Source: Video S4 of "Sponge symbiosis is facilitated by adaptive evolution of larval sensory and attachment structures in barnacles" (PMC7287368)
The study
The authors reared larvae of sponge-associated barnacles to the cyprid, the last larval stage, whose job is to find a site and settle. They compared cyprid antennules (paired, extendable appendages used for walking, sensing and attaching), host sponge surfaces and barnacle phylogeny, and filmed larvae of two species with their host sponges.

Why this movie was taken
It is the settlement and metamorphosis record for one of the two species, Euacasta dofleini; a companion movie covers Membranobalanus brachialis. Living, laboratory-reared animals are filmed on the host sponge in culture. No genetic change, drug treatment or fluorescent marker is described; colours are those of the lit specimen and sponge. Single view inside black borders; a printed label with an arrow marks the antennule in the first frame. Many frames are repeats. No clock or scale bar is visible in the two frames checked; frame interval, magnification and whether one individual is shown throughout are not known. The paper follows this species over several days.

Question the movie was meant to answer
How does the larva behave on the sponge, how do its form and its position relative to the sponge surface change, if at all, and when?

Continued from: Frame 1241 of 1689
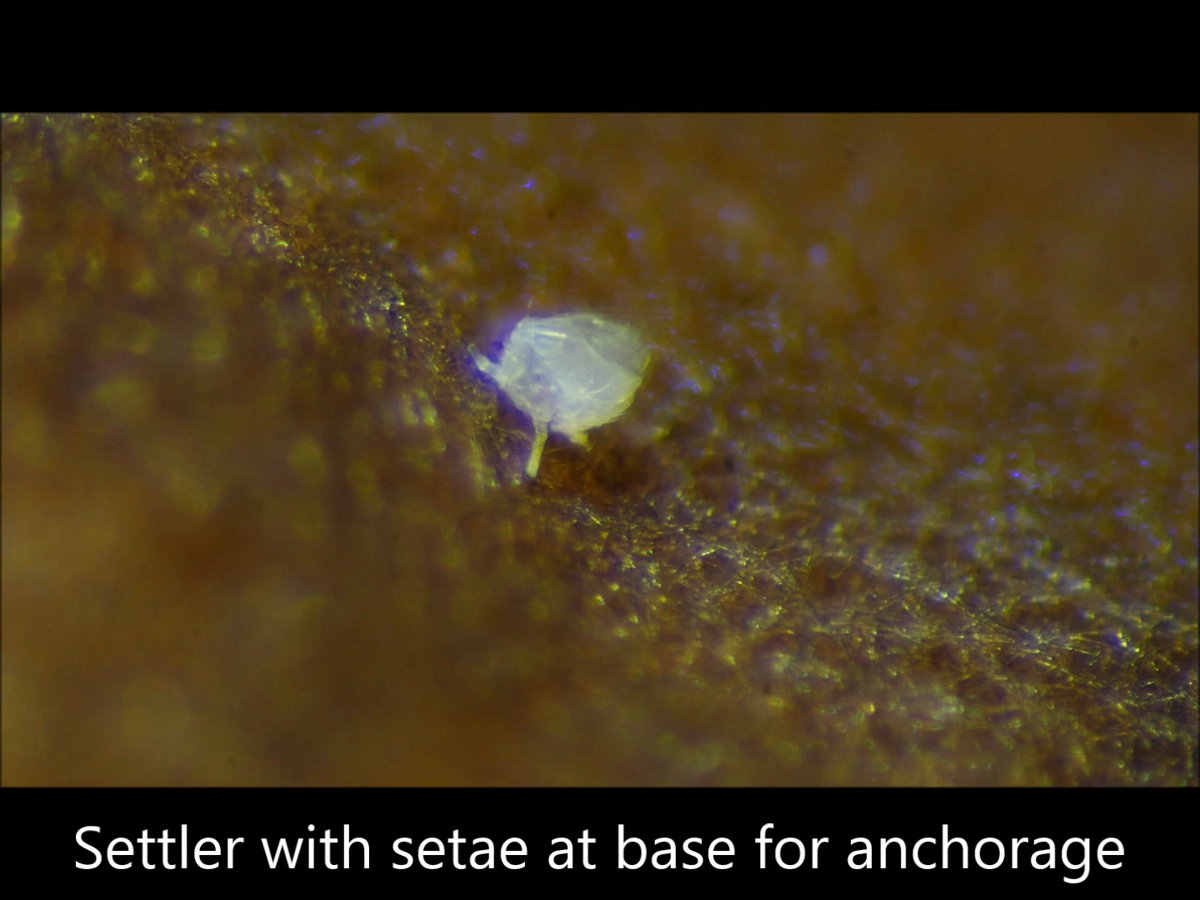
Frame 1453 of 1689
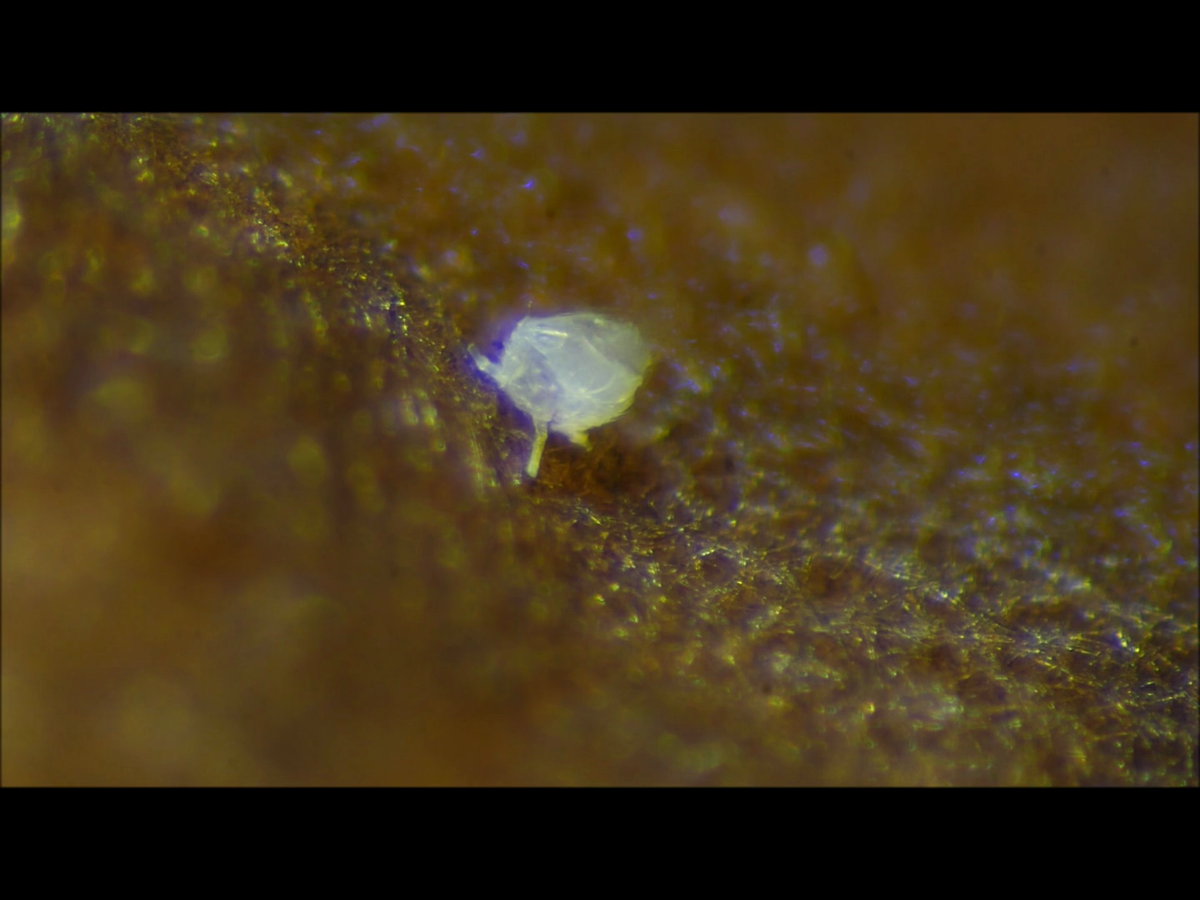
The juvenile keeps its place and pose outside while something inside it works in slow cycles. Its outline, stout basal rod and two other projections hold the same positions against the hollow and ridge, which contrasts with the rocking of the earlier juvenile view. Beneath the translucent cuticle, a shaded area toward the basal side darkens gradually and then brightens again within a few frames, twice in this stretch, near frames 1330 and 1415. Fine lines across the body shift slightly as well. The nearby sponge does not flicker with it, so lighting is not the cause.

Such slow change with a quick reset is what repeated muscle contraction, or limbs beating inside the mantle cavity, would give; the moving part is not identified. In another barnacle the short limbs of the early juvenile beat almost continuously inside the body, probably for respiration, before they can be extended to feed (PMC3364257). No cirral fan extends here, so feeding is not shown. The outer stillness would fit a firmer hold, but no force tests it, and setae cannot be separated from hidden cement. The rod's blunt end remains visible, and the sponge has not advanced over the body.

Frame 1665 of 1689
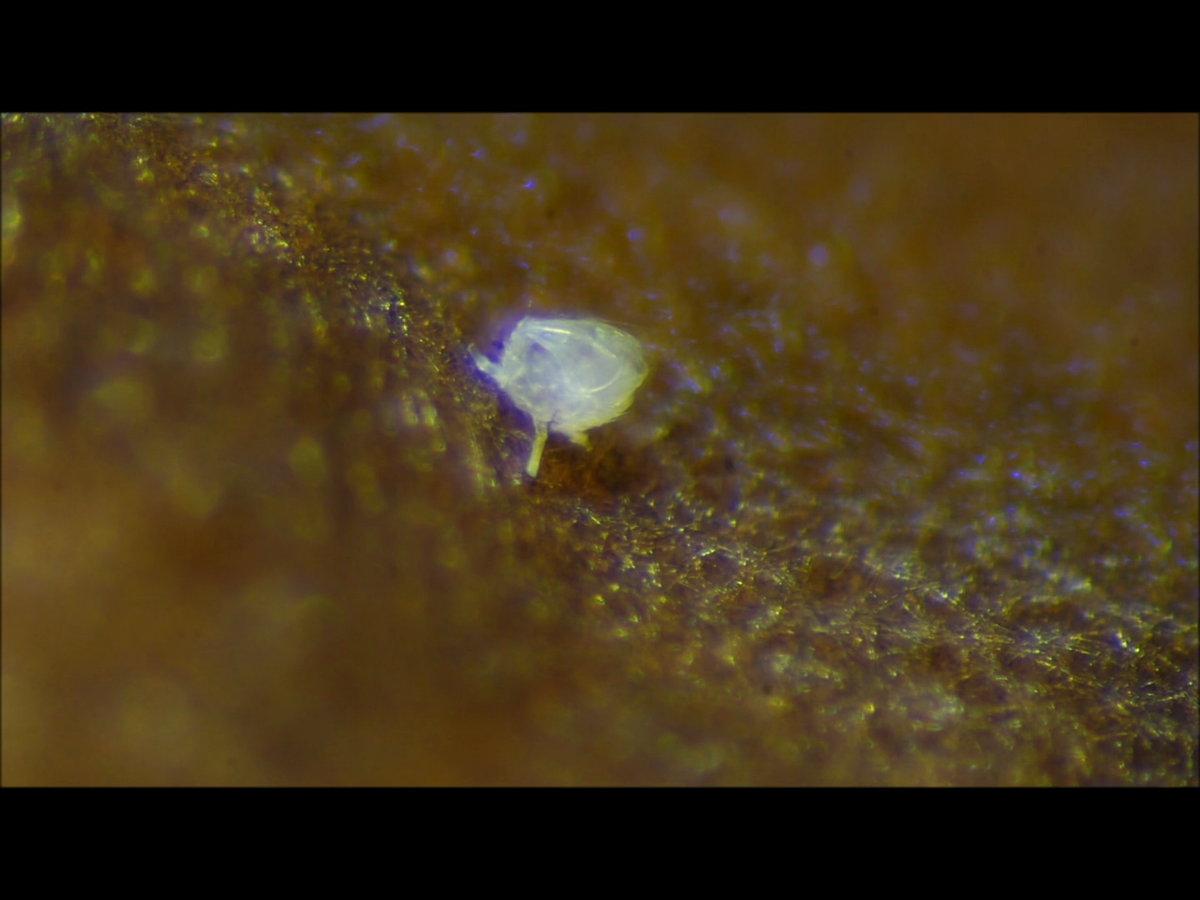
The juvenile changes posture, and the movement is largest at its free end while its base stays put. For most of the interval only the internal cycle goes on, with the basal-side shading again darkening slowly and resetting quickly, three more times at uneven spacing. Just after the last reset, the free end swells very slightly and then draws inward along the margin away from the sponge, and keeps that narrower shape. Bright lines beneath the translucent cuticle rearrange with it. The stout rod, the process toward the ridge and the shorter basal projection stay against the same sponge landmarks, so the body probably flexes or contracts over a held base. That modestly supports basal anchorage, though it cannot separate setae from hidden cement.

Muscles acting on the soft, probably still weakly plated body wall are the likely drivers; a slight tilt could also shorten the outline. Very fine lines now appear along the free margin and may be cirral tips or setae, but they are too faint to identify and show no beat. The rod's end remains visible and the sponge has not advanced. This view still shows an exposed juvenile, with any embedding left undocumented so far.

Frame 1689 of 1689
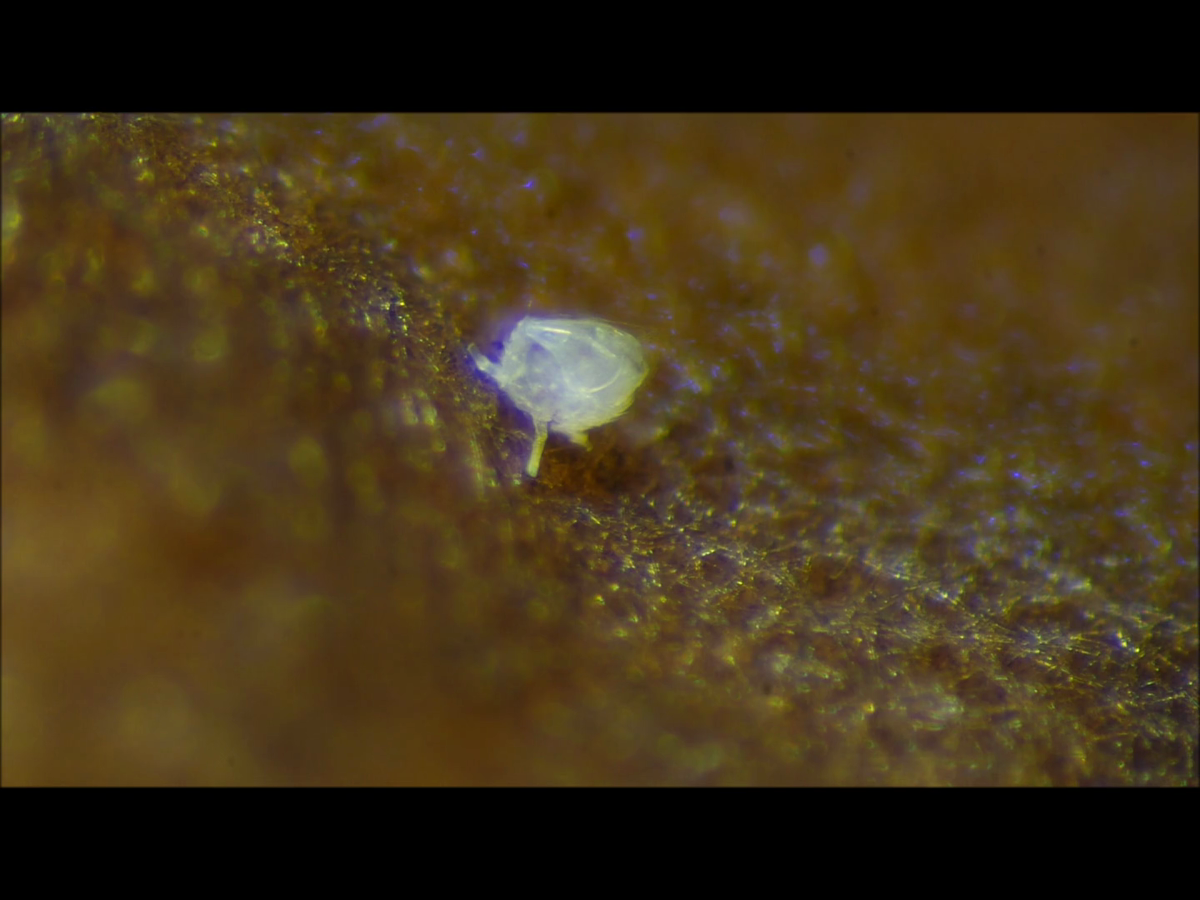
The juvenile does not visibly change in these last frames. Its free end keeps the narrowed shape it took just before, without springing back, so the earlier movement was a change of posture, held at least this long, rather than part of a rhythmic cirral beat. The basal rod and other projections stay against the same sponge landmarks, and the out-of-focus sponge nearby shows no contraction or advance. So brief a stretch, possibly of repeated frames, cannot test the grip.

The movie therefore ends with a cyprid's exploration and site choice, then a metamorphosed, still movable juvenile with basal outgrowths, lying largely exposed on its host. Change of form comes before any evident embedding. The moult itself, the formation of the outgrowths, any cement and the timing all fall in the cuts or out of sight. Later sinking or sponge overgrowth remains possible, but is not shown here.

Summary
The barnacle cyprid walks its sponge host on antennules that grip and let go, then becomes a juvenile that must hold onto soft, living tissue. There is no clock, so frame numbers give order, not duration. The labelled opening is a still of the pose near frame 367. From frame 61 the larva pivoted about a held contact and then reached a new one (about 97–121). It stepped on twice more, by about half a body length (319–349 and 448–478), the second time after the caption said it had selected a site. It then pivoted about a fixed tip until frame 571. After a cut (573–829) it stayed held at the front, swung its rear four times and briefly kicked what are probably its swimming limbs.

By frame 833 a juvenile with faint cirri lay beside a cast carapace; the moult fell in the cut. The juvenile rocked out, part-way back and out again (943–1045). At frame 1181, after another cut, it had basal projections. Slow internal cycles followed, and its free end narrowed near frames 1612–1632 over a held base. Muscles probably drove these movements; any cement stayed hidden.

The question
The movie answers partly. Behaviour is the clearest part: the cyprid explores by repeated hold, pull and regrip, then keeps one frontal hold. The caption's selection is not the last change of contact. Form changes from cyprid to juvenile between the views at frames 829 and 833, and basal outgrowths are first evident at frame 1181, but cuts hide both transitions and their real timing. Identity across cuts is also inferred.

Position changes from standing off on the antennule to lying close to the sponge, then beside a dark hollow. The juvenile is still largely exposed at the end. In the companion movie, *Membranobalanus brachialis* follows another order: its captions name embedding while the animal still has cyprid form, and it becomes progressively obscured at the sponge surface. In *Euacasta dofleini* the carapace comes off on the surface, with no clear penetration, sinking or overgrowth; later embedding is neither shown nor excluded.

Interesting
1. The held cyprid swung its rear by up to a tenth of its length, and the new juvenile later rocked in place. Both suggest a small, flexible tether. In another barnacle, cemented cyprids and fresh juveniles move in this way on larval cement alone (PMC3364257). I am confident of the movement, not the hold. Side-view filming in gentle flow and sections stained for cement would test it.

2. Inside the outwardly still juvenile, shading darkened slowly and reset quickly five times between frames 1264 and 1603, every 52–84 frames. It could be body contraction or limbs beating inside the mantle cavity. The cycle is clear, but the moving part is not. Transmitted-light filming at a known frame rate would show it.

3. The stout basal rod ends visibly at the hollow's edge (frames 1241–1689). It could be an anchoring seta, as captioned, or a retained antennule. My confidence is low for either. Electron microscopy would show joints or an attachment disc; cutting the projections and measuring detachment force would test function.

